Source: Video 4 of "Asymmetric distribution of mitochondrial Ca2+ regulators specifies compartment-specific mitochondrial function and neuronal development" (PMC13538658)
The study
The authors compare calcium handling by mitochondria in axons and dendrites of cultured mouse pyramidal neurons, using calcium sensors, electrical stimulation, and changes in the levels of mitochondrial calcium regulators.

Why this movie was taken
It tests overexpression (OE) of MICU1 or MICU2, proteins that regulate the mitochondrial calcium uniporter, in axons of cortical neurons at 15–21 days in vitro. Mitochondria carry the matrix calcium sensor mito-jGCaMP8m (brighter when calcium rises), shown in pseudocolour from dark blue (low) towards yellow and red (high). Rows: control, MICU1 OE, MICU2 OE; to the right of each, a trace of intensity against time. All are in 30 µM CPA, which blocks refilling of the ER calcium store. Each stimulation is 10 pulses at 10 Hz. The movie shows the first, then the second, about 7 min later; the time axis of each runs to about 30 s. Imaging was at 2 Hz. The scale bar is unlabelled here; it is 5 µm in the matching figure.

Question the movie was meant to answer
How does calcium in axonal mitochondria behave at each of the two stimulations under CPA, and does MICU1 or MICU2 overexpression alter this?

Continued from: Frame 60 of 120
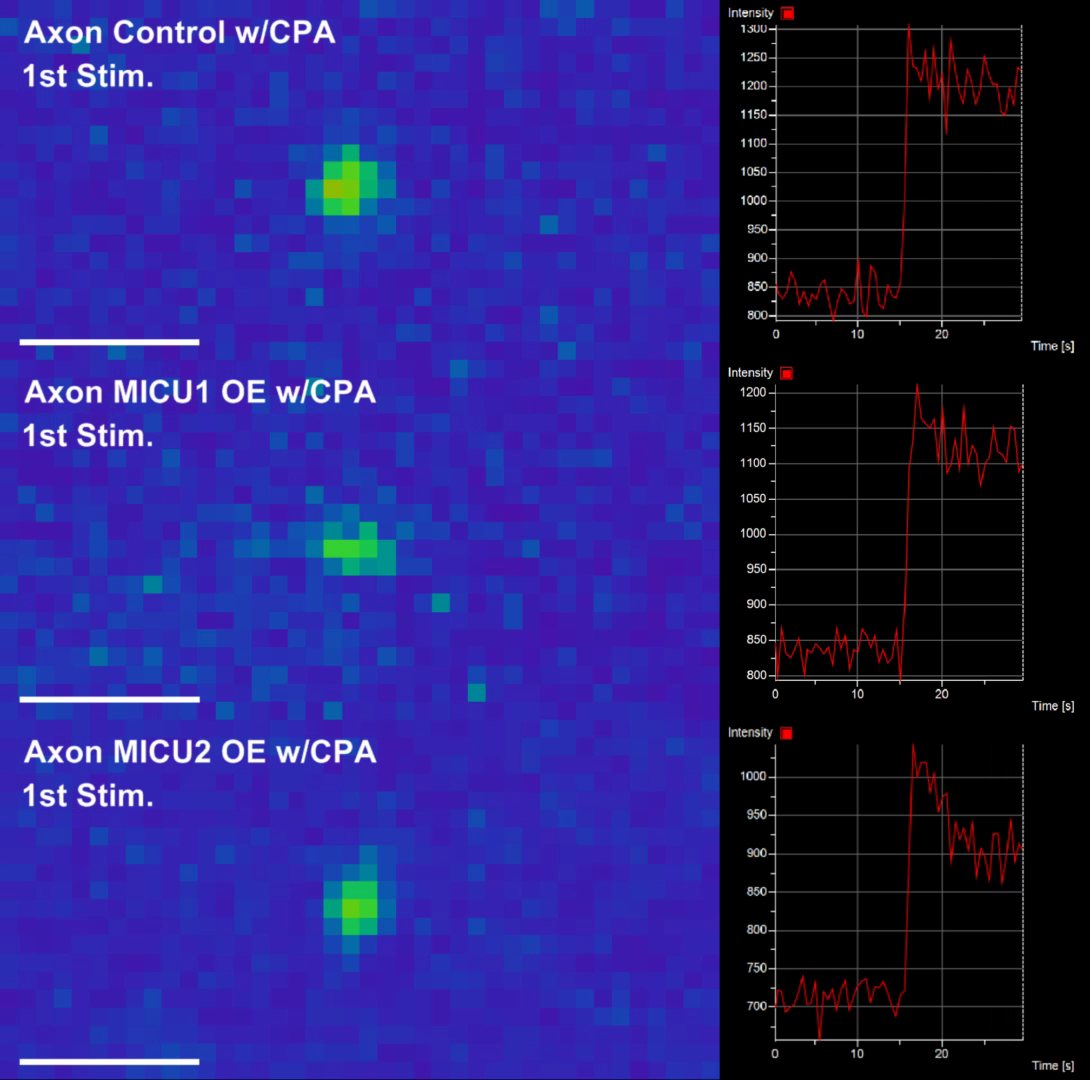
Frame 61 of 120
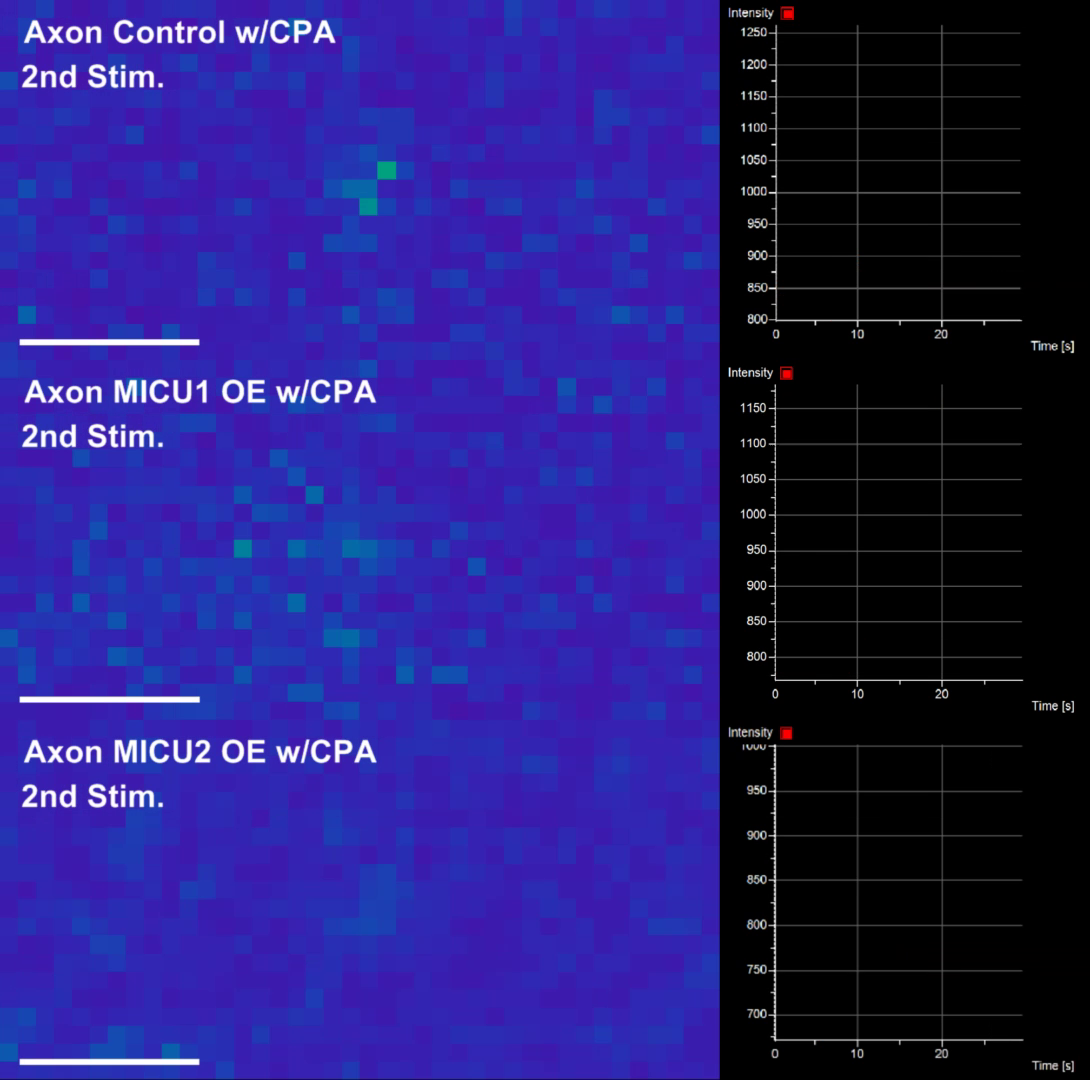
The axonal mitochondria have emptied most or all of their load during the roughly 7 min between recordings, which answers the question left open by the plateaus. At the start of the second recording, the control matrix is down to a few faint pixels, MICU1 is hardly distinguishable from background and MICU2 is a very weak patch, all close to their appearance before the first train. The traces are still empty, so a small residual load cannot be excluded.

The plateaus were therefore slow clearance rather than permanent retention. Exchangers such as NCLX probably returned calcium to the cytosol, and with SERCA blocked, plasma-membrane pumps and sodium–calcium exchange probably carried it out of the axon. Bleaching or slight defocus could add to the dimming. Neither MICU1 nor MICU2 overexpression visibly prevents recovery, but the unrecorded gap hides any difference in its speed. The second train can now test whether uptake is repeatable after longer ER-pump block.

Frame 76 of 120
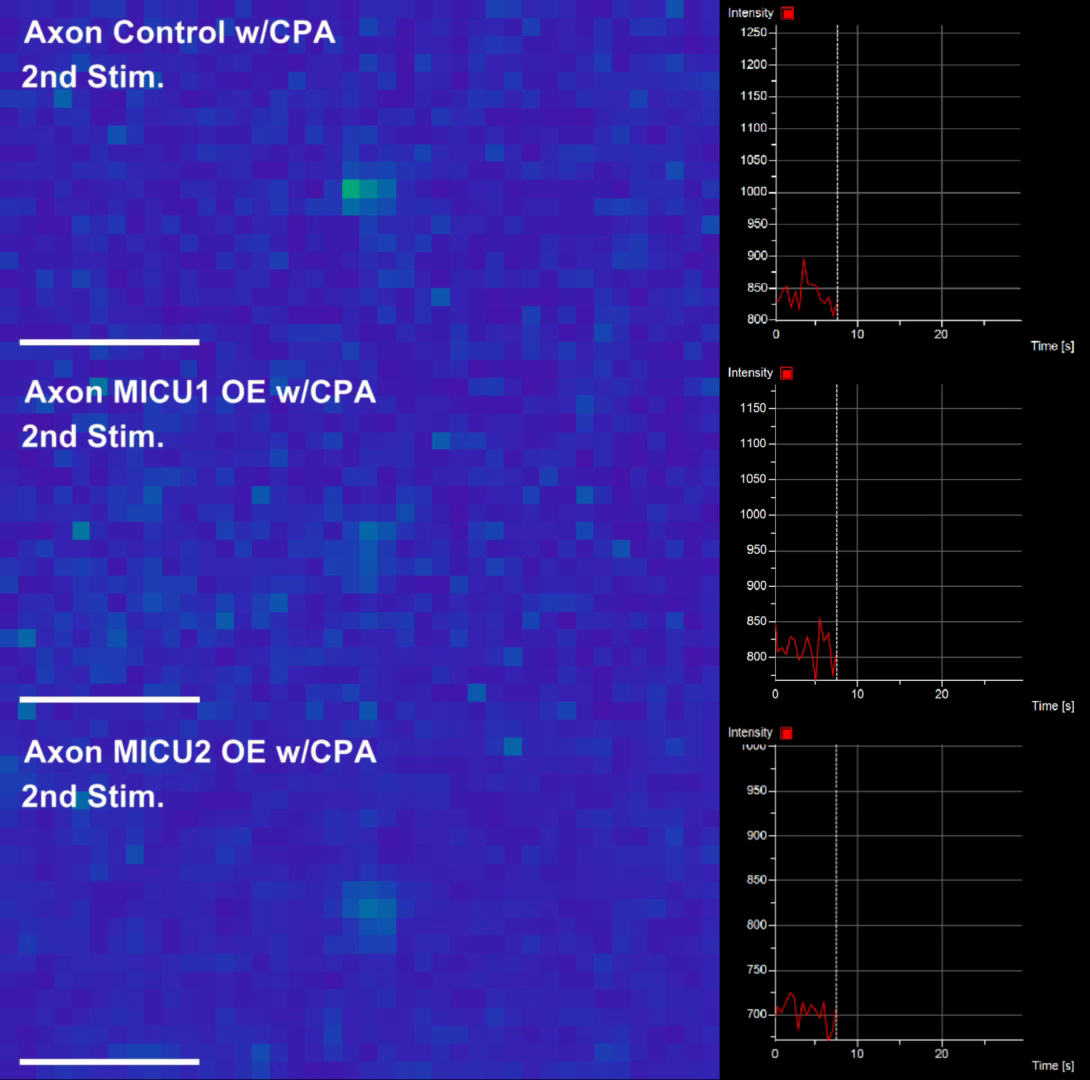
The three axonal mitochondria are back at resting matrix calcium. Over the first 7.5 s of the second recording, the mito-jGCaMP8m traces fluctuate around 840 in control, 815 with MICU1 and 705 with MICU2, within noise of their levels before the first train (about 840, 830 and 710). Control's rise to nearly 900 at 3.5 s fades within about 2 s and resembles its earlier swings, so it is not clear uptake.

These traces settle the doubt about residual load: little or no measurable calcium remains from the plateaus near 1,200, 1,110 and 900. Efflux therefore outpaced influx during the gap, even with SERCA blocked. The matched baselines also argue against substantial bleaching or defocus, unless these happened to offset leftover calcium. Seven more minutes of CPA have probably drained the ER further, yet no mitochondrion has become visibly loaded at rest, with or without extra MICU1 or MICU2. The second train thus starts from nearly the same matrix state as the first.

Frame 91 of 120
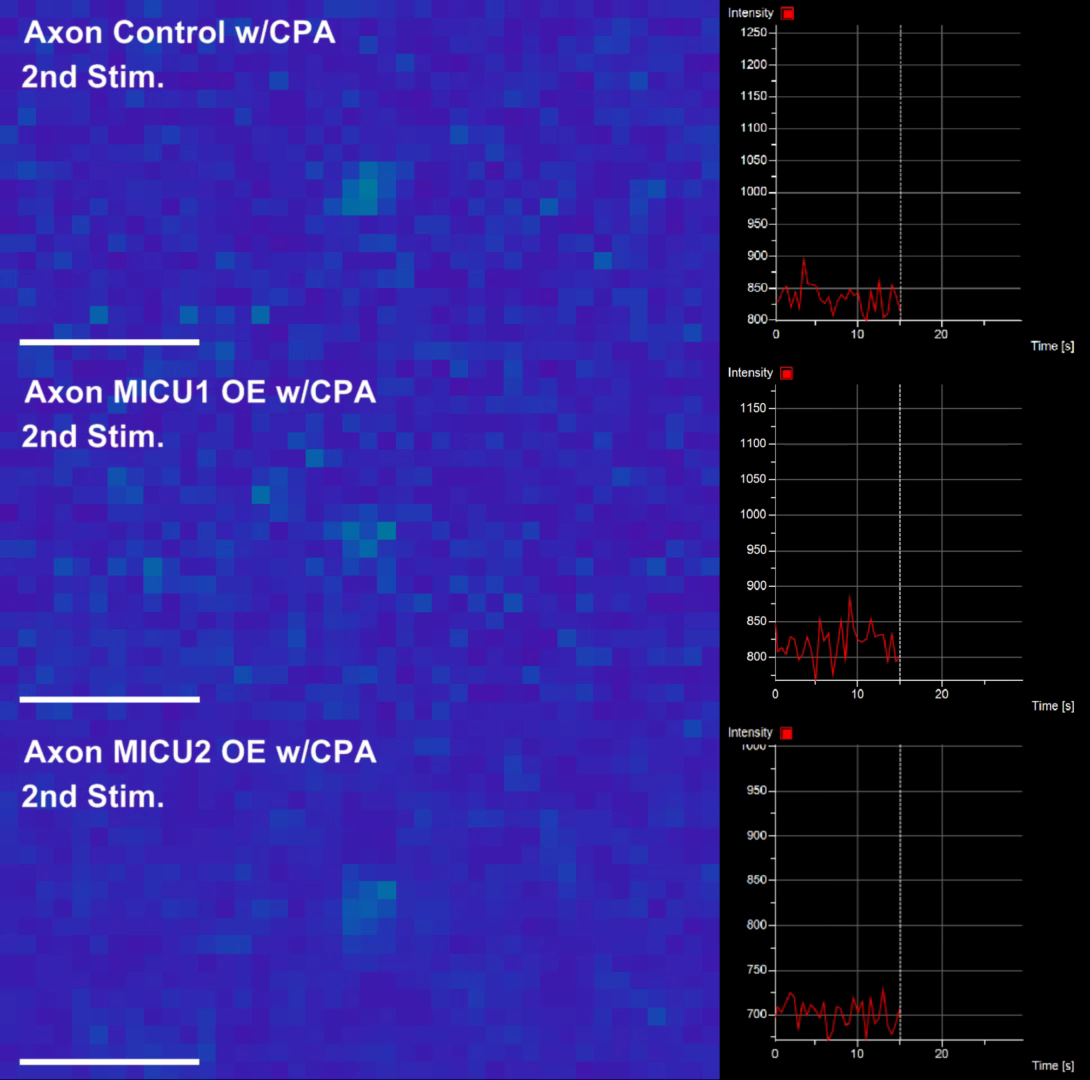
The three axonal mitochondria stay at rest through 15 s of the second recording, with matrix calcium low and steady. Mito-jGCaMP8m fluctuates around 835 in control, 820 with MICU1 and 705 with MICU2, with no trend in any matrix. MICU1's jump to about 885 near 9 s is mostly gone by the next frames and leaves no plateau, unlike the load taken up in the first train, so it is probably noise in a dim spot.

Resting influx and efflux thus still appear balanced after a previous load and more than 7 min of SERCA block, with no visible sign that extra MICU1 or MICU2 makes the uniporter leak calcium at rest. The sensor may miss small changes at such low calcium, however. The first response began at about 15.5 s; if the second train has the same timing, it is due now, so this flat stretch is a pre-stimulus baseline and says nothing yet about whether uptake is preserved.

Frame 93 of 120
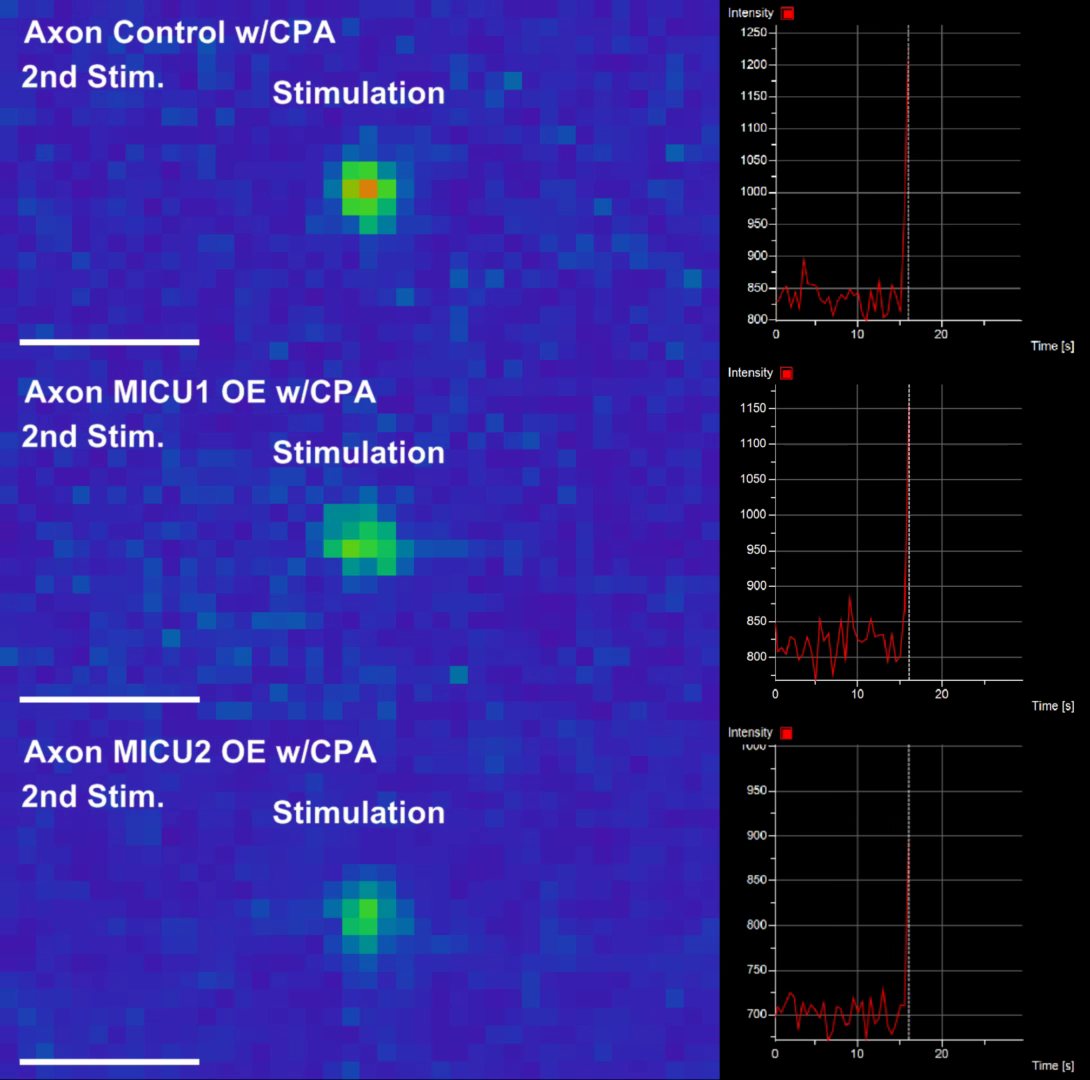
All three axonal mitochondria take up calcium again as the second train arrives, so uptake is repeatable after the earlier load was cleared and after at least 7 more minutes of SERCA block. The control matrix reaches about 960 at 15.5 s and 1,200 at 16 s. MICU1 goes from about 870, still within its noise, to roughly 1,150, and MICU2 from about 710 to nearly 900.

At this same point in the first train they stood near 1,300, 1,090 and 880, so there is no consistent weakening. Uptake this fast, with the ER probably more depleted, favours calcium entering through plasma-membrane channels as the main source, though a residual ER contribution is possible.

MICU2's one-frame lag behind control repeats, so noise alone is a less likely cause, but MICU1 also shows no clear rise at 15.5 s this time. A higher uniporter threshold could delay uptake, yet so could smaller calcium entry or a fixed timing offset. In other recordings of this study, axonal mitochondria without MICU overexpression can lag as much, so the delay does not single out MICU2. The 1 s train may still be running, so these are not yet peaks.

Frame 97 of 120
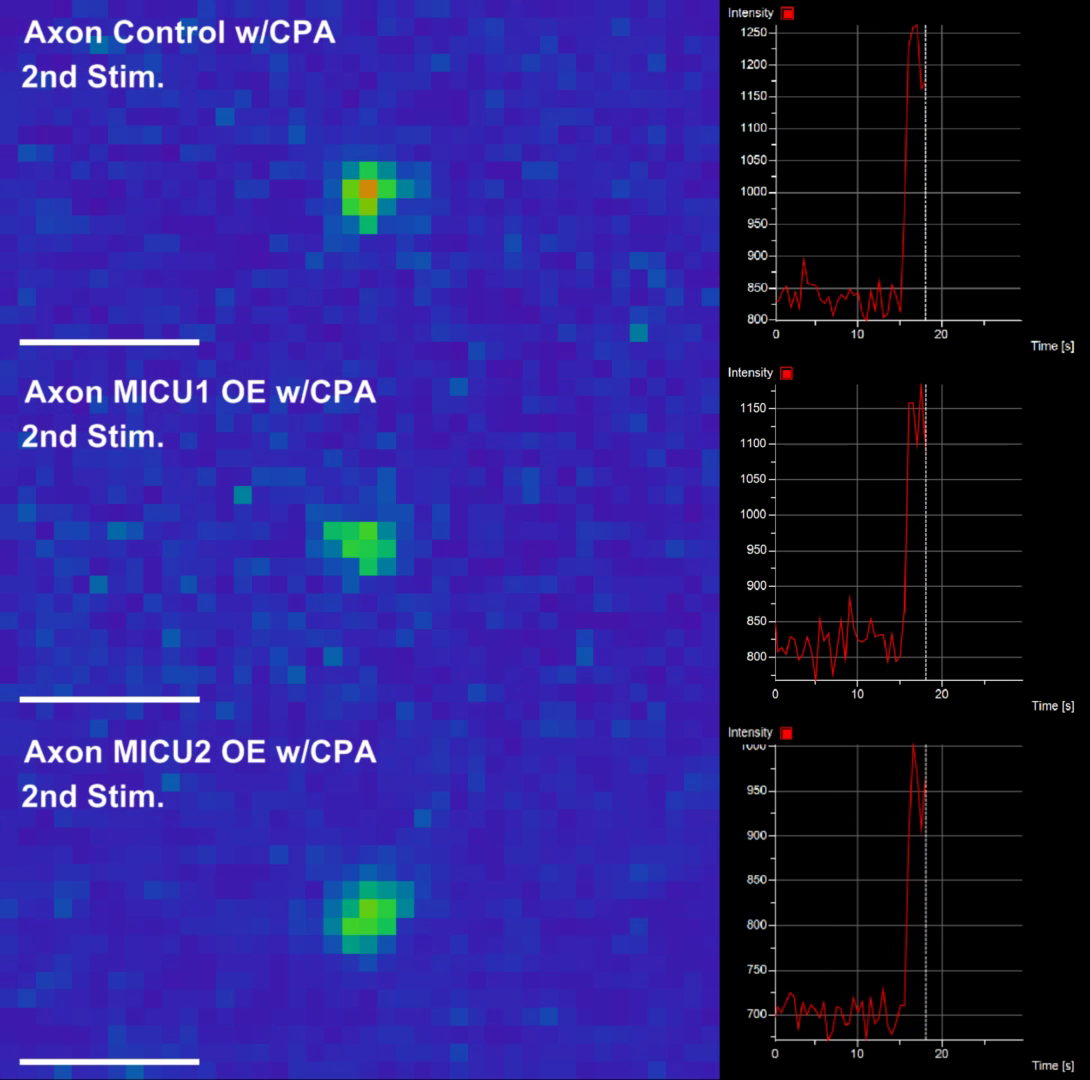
The matrices have finished filling and again hold most of what they took up, so the second train nearly reproduces the first despite longer SERCA block. The control signal peaks near 1,260 around 17 s, and MICU2 near 1,000 at 16.5 s. MICU1 is already about 1,155 at 16 s and then flickers between 1,090 and 1,185. The peak gains are about 90–97% of those from the first train. Averaged over 16.5–18 s, control and MICU1 again reach about 95%, while MICU2 reaches nearer 85%, so a modest loss there is possible but close to the noise.

Uptake per train therefore does not seem to depend strongly on an ER store refilled between trains, which fits calcium entering through plasma-membrane channels and then the uniporter. A sensor near saturation could hide a modest loss.

By 18 s control is near 1,170, MICU1 near 1,100 and MICU2 near 965 after a one-frame dip to 905. Efflux is again slow compared with uptake, and it is too early to tell whether MICU2's quicker early emptying repeats. Neither overexpression visibly prevents repeated loading in these single mitochondria.

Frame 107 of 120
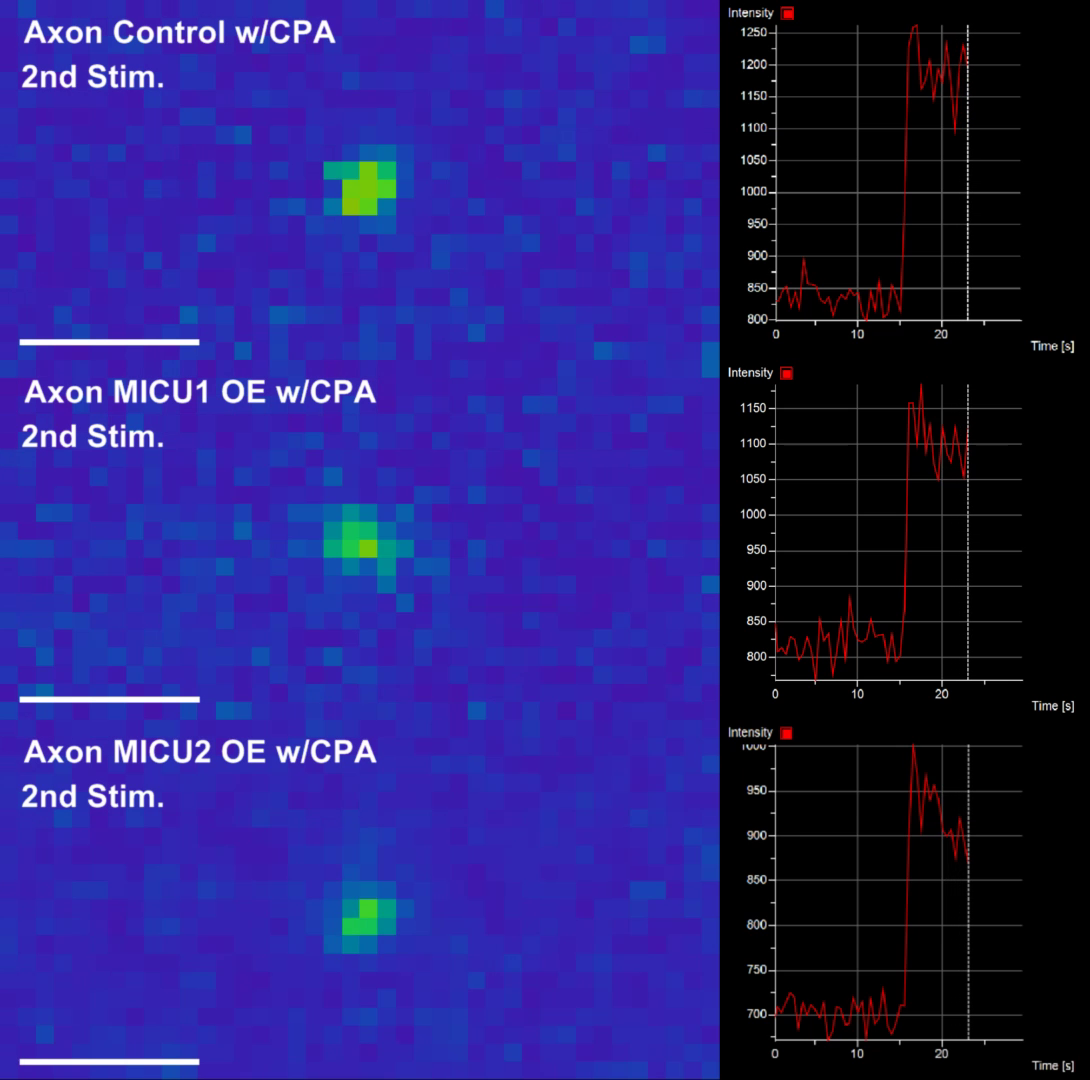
The MICU2 mitochondrion is again losing calcium faster than control, but this time hardly faster than MICU1. From 18 to 23 s MICU2 falls in steps from about 965 to around 900, leaving about two-thirds of its peak gain. MICU1 averages near 1,090 and holds about three-quarters, while control fluctuates around 1,185 and holds about four-fifths. Their swings, such as control's drop to 1,095 and rebound, are one-frame noise.

A quicker loss than control after both trains could be a stable property of the MICU2 mitochondrion or its axon. Its lead over MICU1, plain after the first train, has shrunk to within the noise, so rapid emptying is not a consistent mark of extra MICU2. Firmer uniporter closure, cutting residual influx while exchangers work, remains possible; so do faster cytosolic clearance, stronger exchange or weaker matrix buffering. Saturation could also flatten control, whose fractional rise is largest, although background is uncorrected. ER reuptake should contribute little in any row under CPA. Two trains in one mitochondrion cannot assign the effect to MICU2.

